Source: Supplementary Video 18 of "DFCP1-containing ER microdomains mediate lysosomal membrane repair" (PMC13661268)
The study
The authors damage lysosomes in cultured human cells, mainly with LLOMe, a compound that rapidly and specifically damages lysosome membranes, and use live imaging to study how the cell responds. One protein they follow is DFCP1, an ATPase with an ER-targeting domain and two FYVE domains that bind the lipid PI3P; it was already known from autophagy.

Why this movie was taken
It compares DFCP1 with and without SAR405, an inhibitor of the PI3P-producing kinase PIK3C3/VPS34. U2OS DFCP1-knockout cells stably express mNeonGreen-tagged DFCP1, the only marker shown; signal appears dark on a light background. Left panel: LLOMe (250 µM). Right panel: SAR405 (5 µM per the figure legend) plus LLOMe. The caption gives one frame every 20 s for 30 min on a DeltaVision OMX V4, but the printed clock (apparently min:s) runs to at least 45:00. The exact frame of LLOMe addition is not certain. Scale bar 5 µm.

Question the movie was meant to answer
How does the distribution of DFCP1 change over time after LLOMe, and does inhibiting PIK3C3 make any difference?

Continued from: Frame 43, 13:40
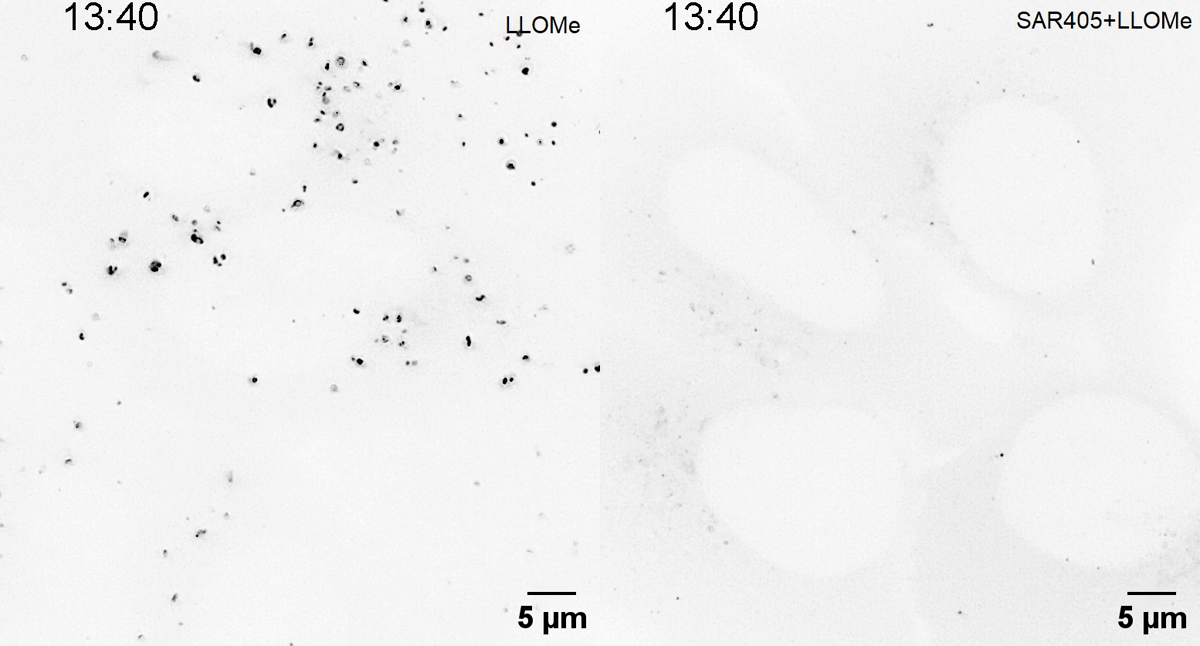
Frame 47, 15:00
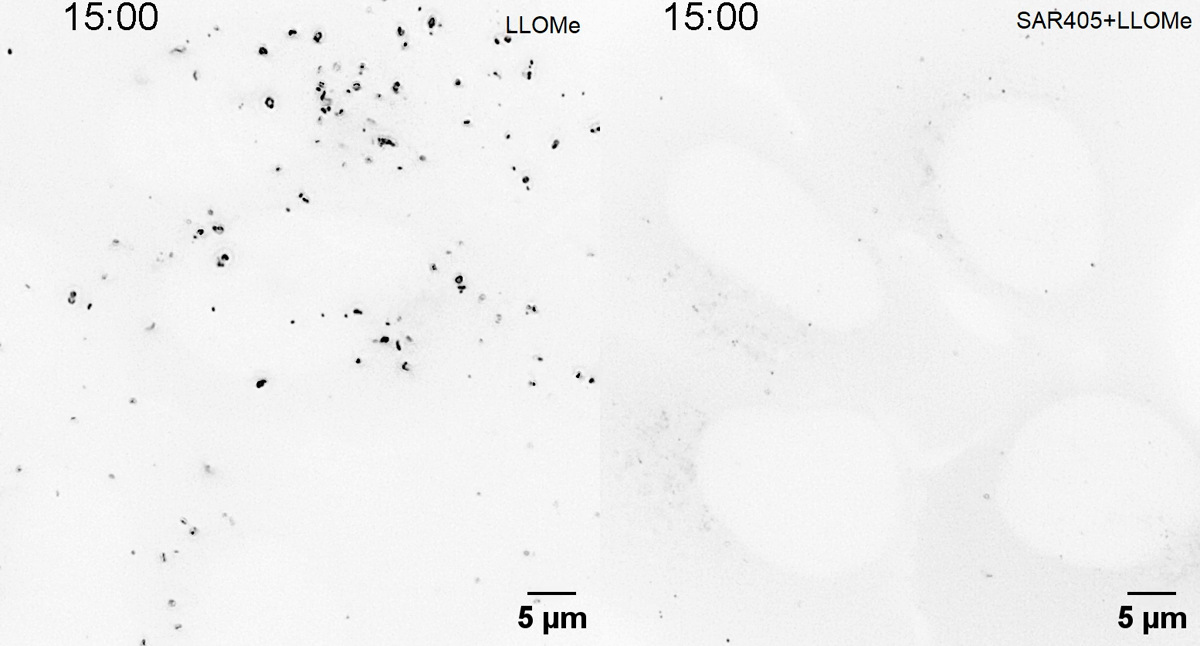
DFCP1 sites in the uninhibited cells repeatedly pass from compact spot to ring to loss, while new sites keep overall recruitment high. A bright spot left of the middle nucleus opens into a ring at 14:00 and largely fades by 14:20. Another, below and to the right of that nucleus, does much the same by 14:40. A two-lobed site near the upper nucleus instead forms a ring that is still strong at 15:00, so site lifetimes vary widely, from under a minute to the roughly five minutes of the earlier cluster. The rings, about 1 µm across, fit DFCP1 around a vesicle such as a lysosome, or an expanding omegasome.

Below the dense group beside the upper nucleus, DFCP1 builds an elongated patch within 40 s, which looks beaded by 15:00. It may be several adjoining sites or a remodelling membrane.

With SAR405, DFCP1 remains in weak patches nearly ten minutes after the card. The dark dot by the lower right nucleus travels about 4 µm along it, still strong at 14:40, then opens into a faint small ring at 15:00. An occasional site can therefore run the spot-to-ring sequence despite the inhibitor, probably on residual PI3P.

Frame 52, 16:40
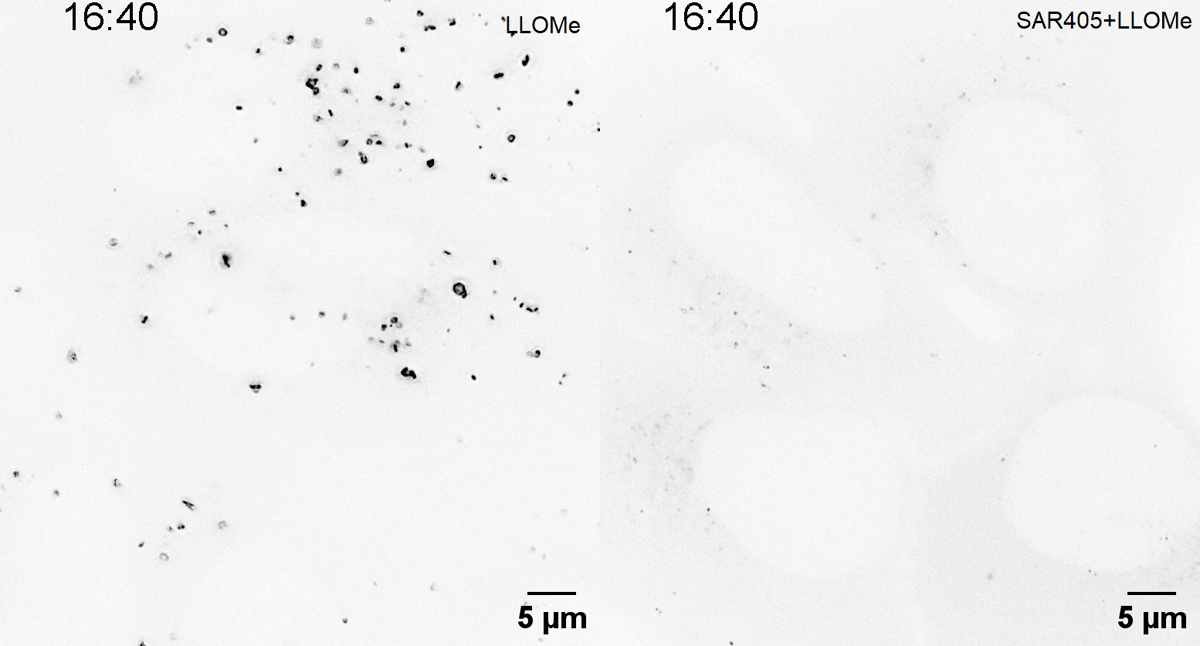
DFCP1 can apparently be recruited again where it has just been released. Right of the middle nucleus, a bright ring breaks into faint dots by 16:00, then a larger ring appears at the same place by 16:20 and is strongly coated at 16:40. The same vesicle may go through a second round of PI3P production, or a neighbour may have moved in. Below that nucleus, another site goes from compact to ring, back to compact, then three-lobed. The last note's sequence of spot, ring, loss is therefore common but not one-way. A strong ring left of the upper dense group does follow it, fading within about a minute.

The elongated patch there resolves into a row of separate spots by 16:00, some later ring-like, favouring several adjoining vesicles or omegasomes over one tubule. Overall recruitment stays high.

With SAR405, DFCP1 shows slightly more tiny dots among its perinuclear patches, but no bright sites more than eleven minutes after the card, which further supports dependence on VPS34.

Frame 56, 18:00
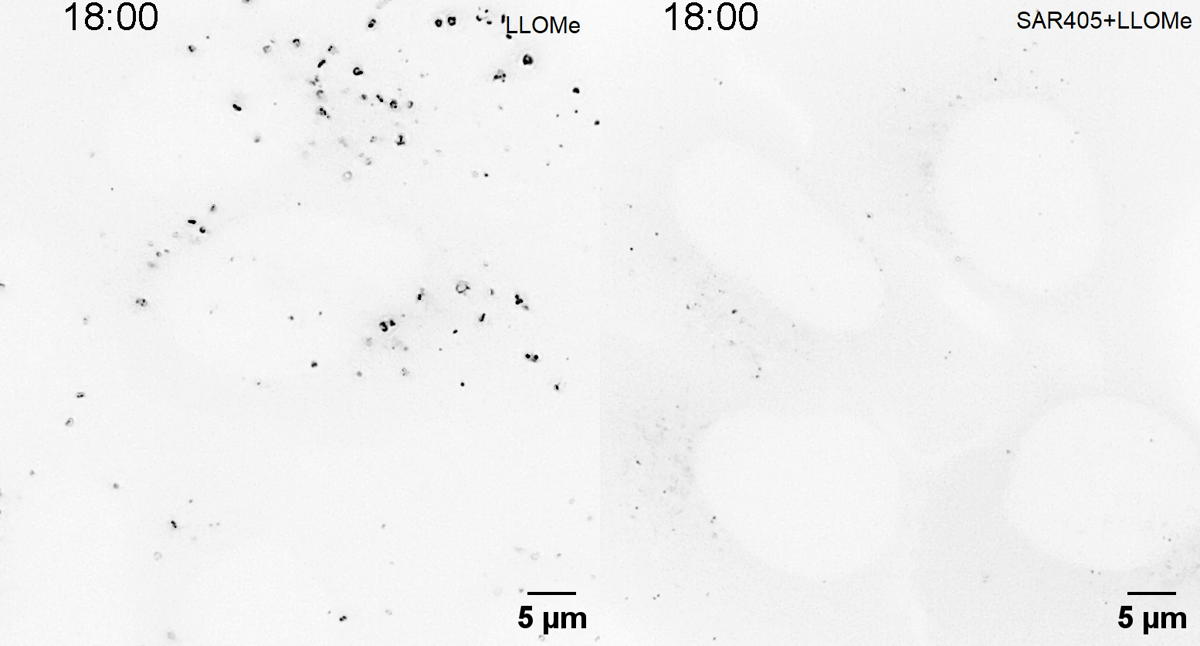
DFCP1 is leaving many membranes at once in the uninhibited cells. Its signal in sites falls by about 40% between 16:40 and 18:00, yet the number of detectable sites hardly changes, so most are dimming rather than disappearing. The large ring right of the middle nucleus becomes uneven, heavily coated on one side at 17:20, then thins to a pale ring of about the same width by 18:00. Starvation omegasomes constrict as they finish (PMC10329651), so fading without collapse suggests DFCP1 leaving a vesicle that itself persists, probably as PI3P is consumed or masked. The three-lobed site below that nucleus opens into a ring by 17:20 and is nearly gone by 18:00, while bright sites left and lower right of the nucleus also fade.

Recruitment has not stopped: curved, paired sites strengthen beside the middle nucleus, and another appears in the upper group at 18:00. Because so many sites dim together, a small focal shift may contribute.

With SAR405, one site below the elongated upper-left nucleus appears at 16:40 and darkens to match a typical uninhibited site by 18:00. Other dots stay tiny almost thirteen minutes after the card. A weak residual response is therefore likely, perhaps from incomplete inhibition, but most recruitment still appears to need VPS34.

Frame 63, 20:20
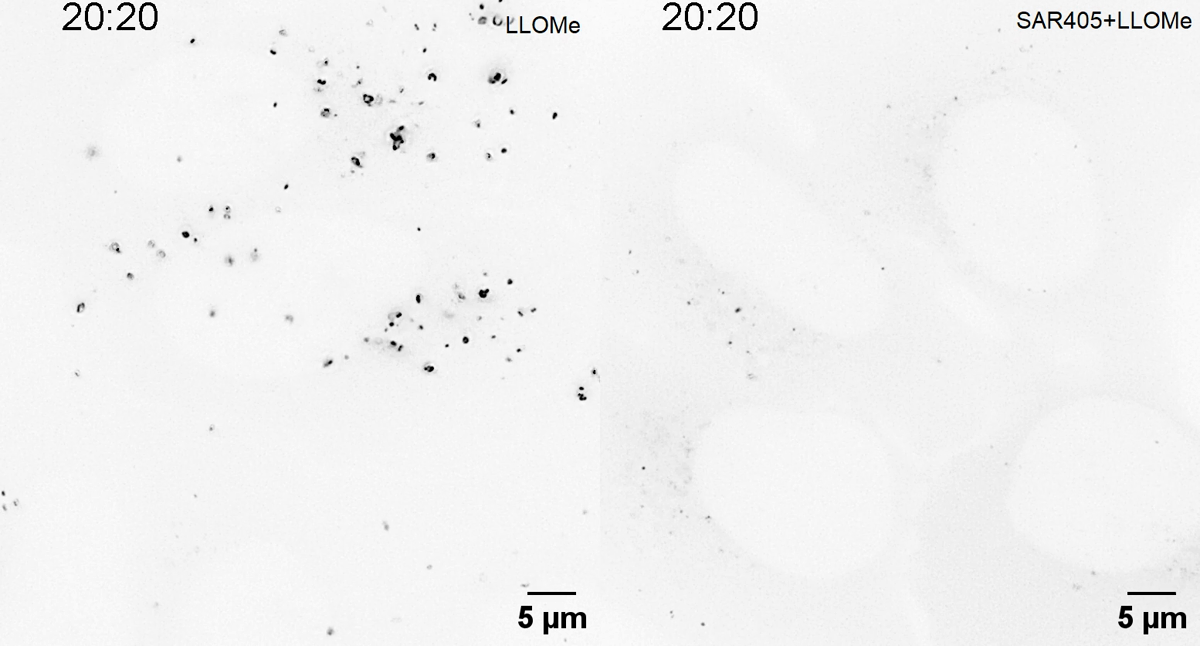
DFCP1 recruitment picks up again in the uninhibited cells, recovering nearly half of the signal lost by 18:00, so that fall was at least partly a fluctuation rather than steady recovery. In the upper group, a short, elongated site becomes two-lobed by 18:40, partly ring-like at 19:00, then a large multi-lobed cluster that persists to 20:20. A smaller site below it develops from about 19:00. DFCP1 is probably accumulating on several adjoining vesicles or omegasomes with sustained PI3P production.

Release continues alongside. Right of the middle nucleus, the pale ring is gone by 19:00, as DFCP1 finishes leaving it, and the bright pair nearby opens into a ring with dots and then weakens. New sites strengthen beside them and left of the nucleus. In the lower cells most sites fade, so neighbouring cells, or regions within the focal plane, are not synchronised.

With SAR405, most sharper dots come and go, but the site below the elongated nucleus keeps gaining DFCP1 and stays in place about fifteen minutes after the card. A small residual response is present, although one strong site against some eighty without inhibitor still fits dependence on VPS34.

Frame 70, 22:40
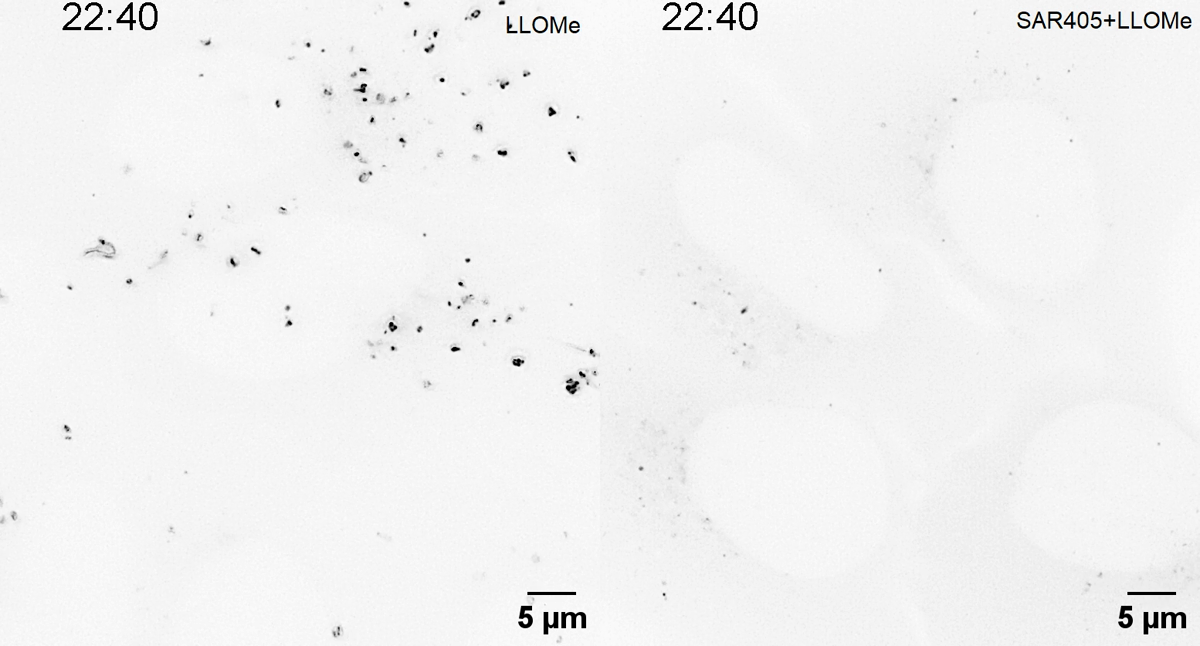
DFCP1 keeps cycling in the uninhibited cells, with one major site dispersing as another assembles. The large upper-group cluster resolves into a rosette of spots by 21:40, then shrinks to a small remnant by 22:40, about four minutes after it formed. Meanwhile, a few small spots at the far right of the lower group grow by 21:40 into a comparable multi-lobed cluster, which persists. The separate lobes favour several adjoining vesicles or omegasomes over one enlarging membrane.

DFCP1 also marks elongated membranes again, as in the short-lived line near 08:00. Left of the middle nucleus, a DFCP1 ring enlarges by 21:40, then extends into a curved, looped structure about 3 µm long by 22:40, and a thin line emerges near the right-hand cluster. DFCP1 may be marking a tubule drawn from a damaged lysosome, or ER membrane stretched along one; a vesicle moving during exposure could also leave a line.

With SAR405, tiny dots and weak patches remain more than seventeen minutes after the card, plus the one steady site below the elongated nucleus. It does not cycle as uninhibited sites do, so it may be a stable deposit or a membrane with persistent residual PI3P. Broad dependence on VPS34 still holds.

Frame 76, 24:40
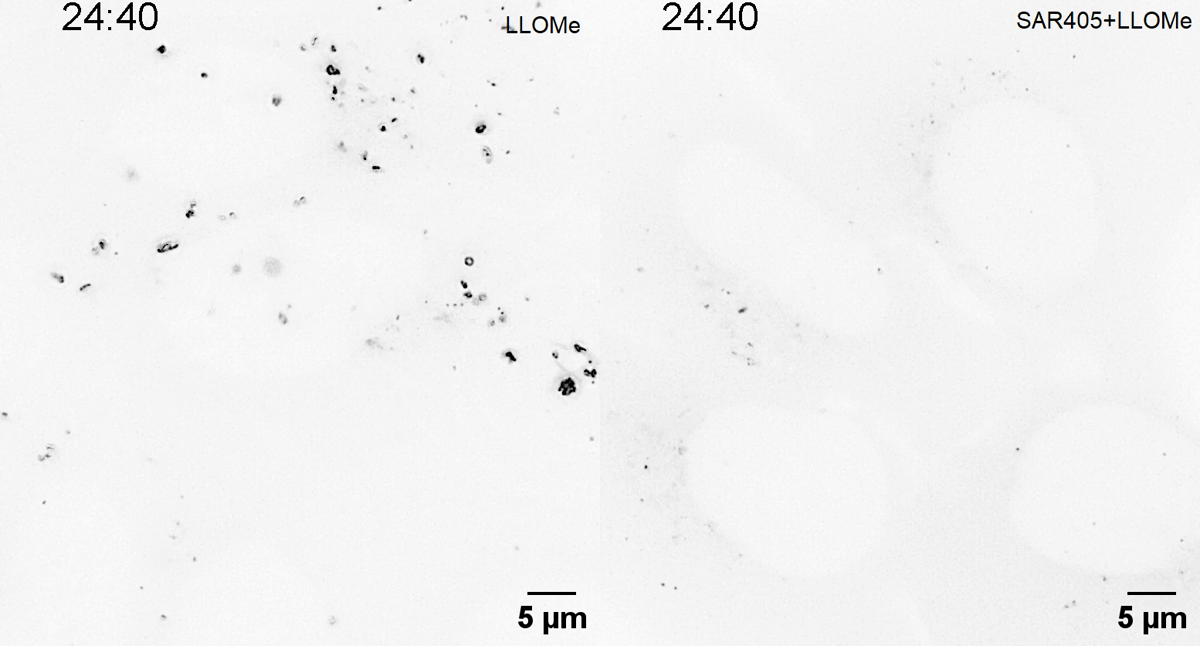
DFCP1 is now concentrated at fewer but often larger sites in the uninhibited cells, as many small puncta in the upper and lower groups fade. The multi-lobed cluster at the far right of the lower group keeps gaining DFCP1 and becomes a dense rosette by 23:40, still strong at 24:40. Nearby, a compact spot opens into a clean ring by 23:40 and holds its size for a minute, as expected if DFCP1 coats a stable vesicle rather than a collapsing omegasome. Over the middle nucleus, a short bright bar instead swells from 23:40 into a pale disc about 2 µm across by 24:40, probably the face of a larger coated vesicle.

The thin line near the rosette extends to roughly 6 µm and persists over several frames before fading, making the last note's motion streak unlikely and favouring a tubule or stretched ER. The loop left of the middle nucleus straightens into a line ending at a bright spot, then gives way to separate spots, possibly by fragmenting.

With SAR405, DFCP1 is essentially unchanged almost twenty minutes after the card, including its one steady site.

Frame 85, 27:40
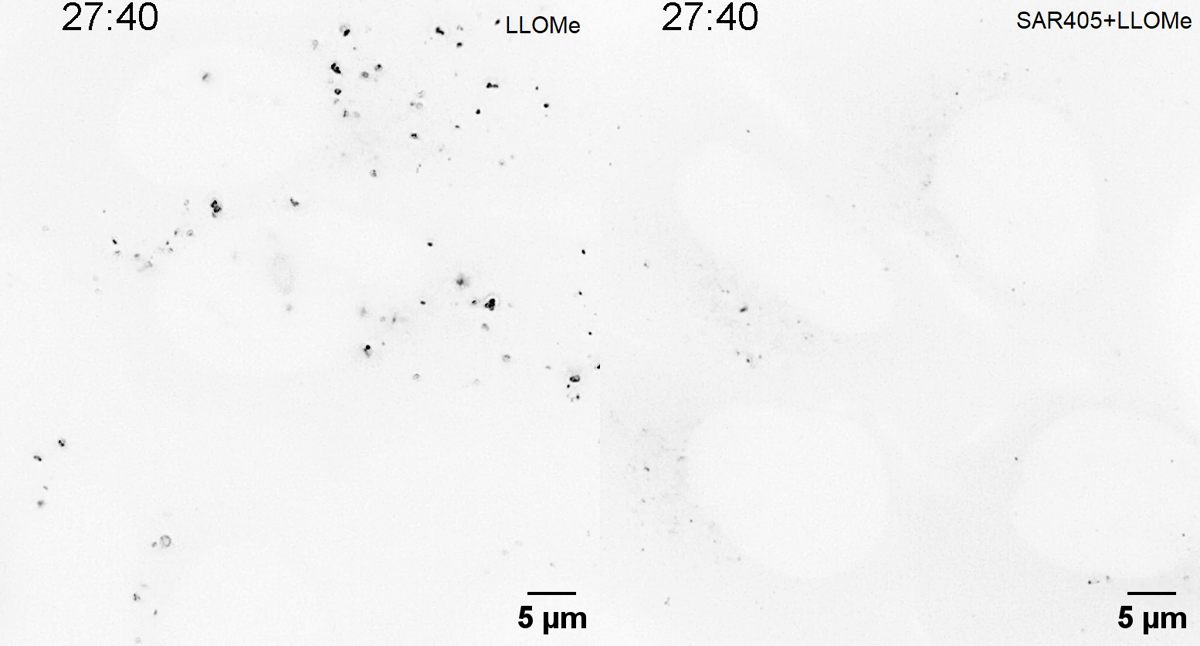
DFCP1 is leaving the largest site in the uninhibited cells while smaller ones assemble, so recruitment shifts location rather than stopping. The rosette at the far right of the lower group stays dense until 25:40, loosens by 26:20, and is a few separate spots by 27:00. Its lifetime of about five minutes resembles the two earlier clusters and the average of about 330 s reported for omegasomes in starved U2OS cells (PMC10329651), suggesting a limited PI3P phase even at the biggest sites. Meanwhile, sites right and left of the middle nucleus build into bright clusters by 27:40.

The clean ring near the rosette shrinks by 25:00 and is gone by 25:40, so the last note's stable vesicle is less secure and a closing omegasome fits too. In the upper group, a DFCP1 line about 2 µm long links spots at 25:40 and leaves separate dots by 27:00, consistent with a tubule breaking up. The pale disc over the middle nucleus becomes a ring by 25:40 and lengthens to about 2 by 4 µm with a defined edge at 27:20, so DFCP1 probably coats a large, growing membrane that is only partly in focus.

With SAR405, DFCP1 shows no further build-up more than twenty-two minutes after the card.

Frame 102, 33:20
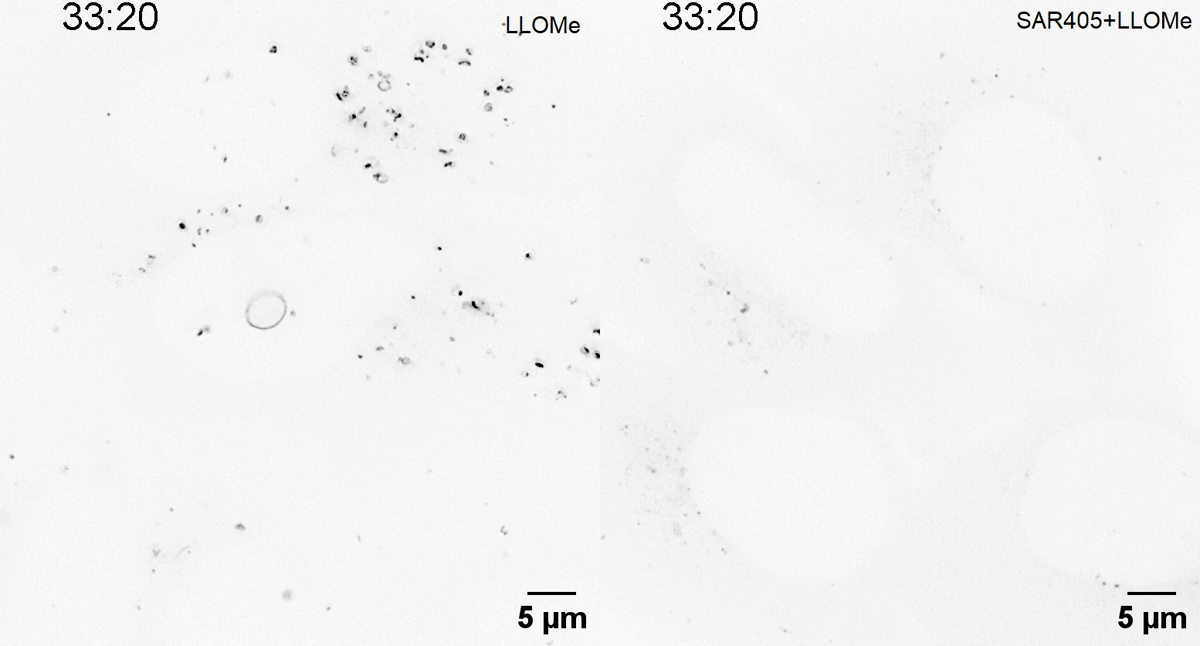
DFCP1 now coats an unusually large membrane in the uninhibited cells. The pale oval over the middle nucleus, about 2 by 4 µm, becomes a sharp, continuous ring by 30:20 and rounds to roughly 4 µm across by 33:20, so it has been growing for about nine minutes since it first showed as a disc. Its persistence and size exceed the other rings here, favouring a swollen endolysosome or other vacuole, although a large ER-wrapped structure or nuclear-envelope fold remains possible. Small DFCP1 spots beside it may be contacts or passing vesicles.

Elsewhere, recruitment keeps shifting. The cluster left of the middle nucleus disperses by 29:40 as neighbouring sites assemble, then that row weakens by 33:20. The right-hand cluster thins, but a bright site appears near it by 32:20. In the upper group, DFCP1 sites multiply and several become rings, so the response is still active almost half an hour after the card.

With SAR405, DFCP1 remains in tiny dots, weak patches and the one steady site, now paler than at its peak, still supporting broad dependence on VPS34.

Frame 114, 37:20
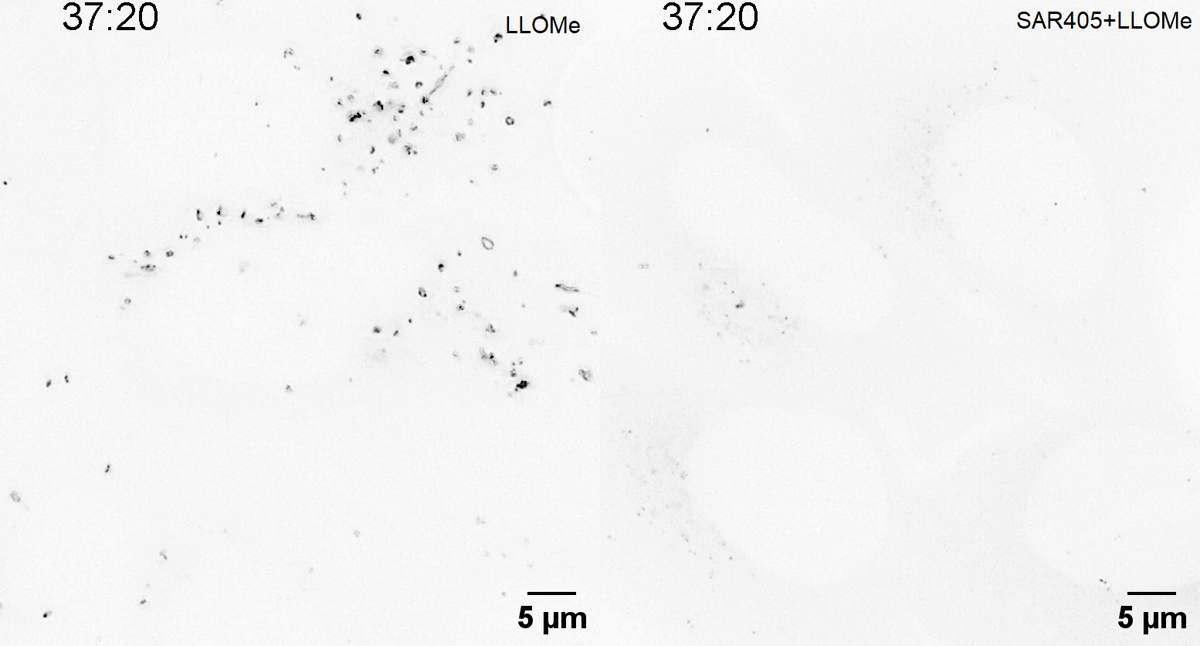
DFCP1's unusually large membrane over the middle nucleus of the uninhibited cells collapses within about a minute, after some nine minutes of growth. Its ring elongates by 34:00, turns small and angular at 34:20, is a crescent only about 2 µm long at 34:40, and is gone by 35:20. The edge stays sharp while it shrinks, so loss of focus is unlikely. This weakens the last note's case for a persistent swollen endolysosome; a deflating vacuole or a closing omegasome fits as well.

DFCP1 also marks long, thin membranes. Right of the middle nucleus, a line reaches at least 10 µm by 36:00, where it leaves the field, then shortens and thickens to about 2 µm of paired edges by 37:20. A line in the upper group also shortens. These look like tubules or stretched ER retracting, rather than breaking into dots as suggested earlier. Near the first, a compact spot opens into a clean ring. Recruitment stays high, with the row above the middle nucleus strengthening.

With SAR405, DFCP1 remains in tiny dots and one steady site over thirty-two minutes after the card.

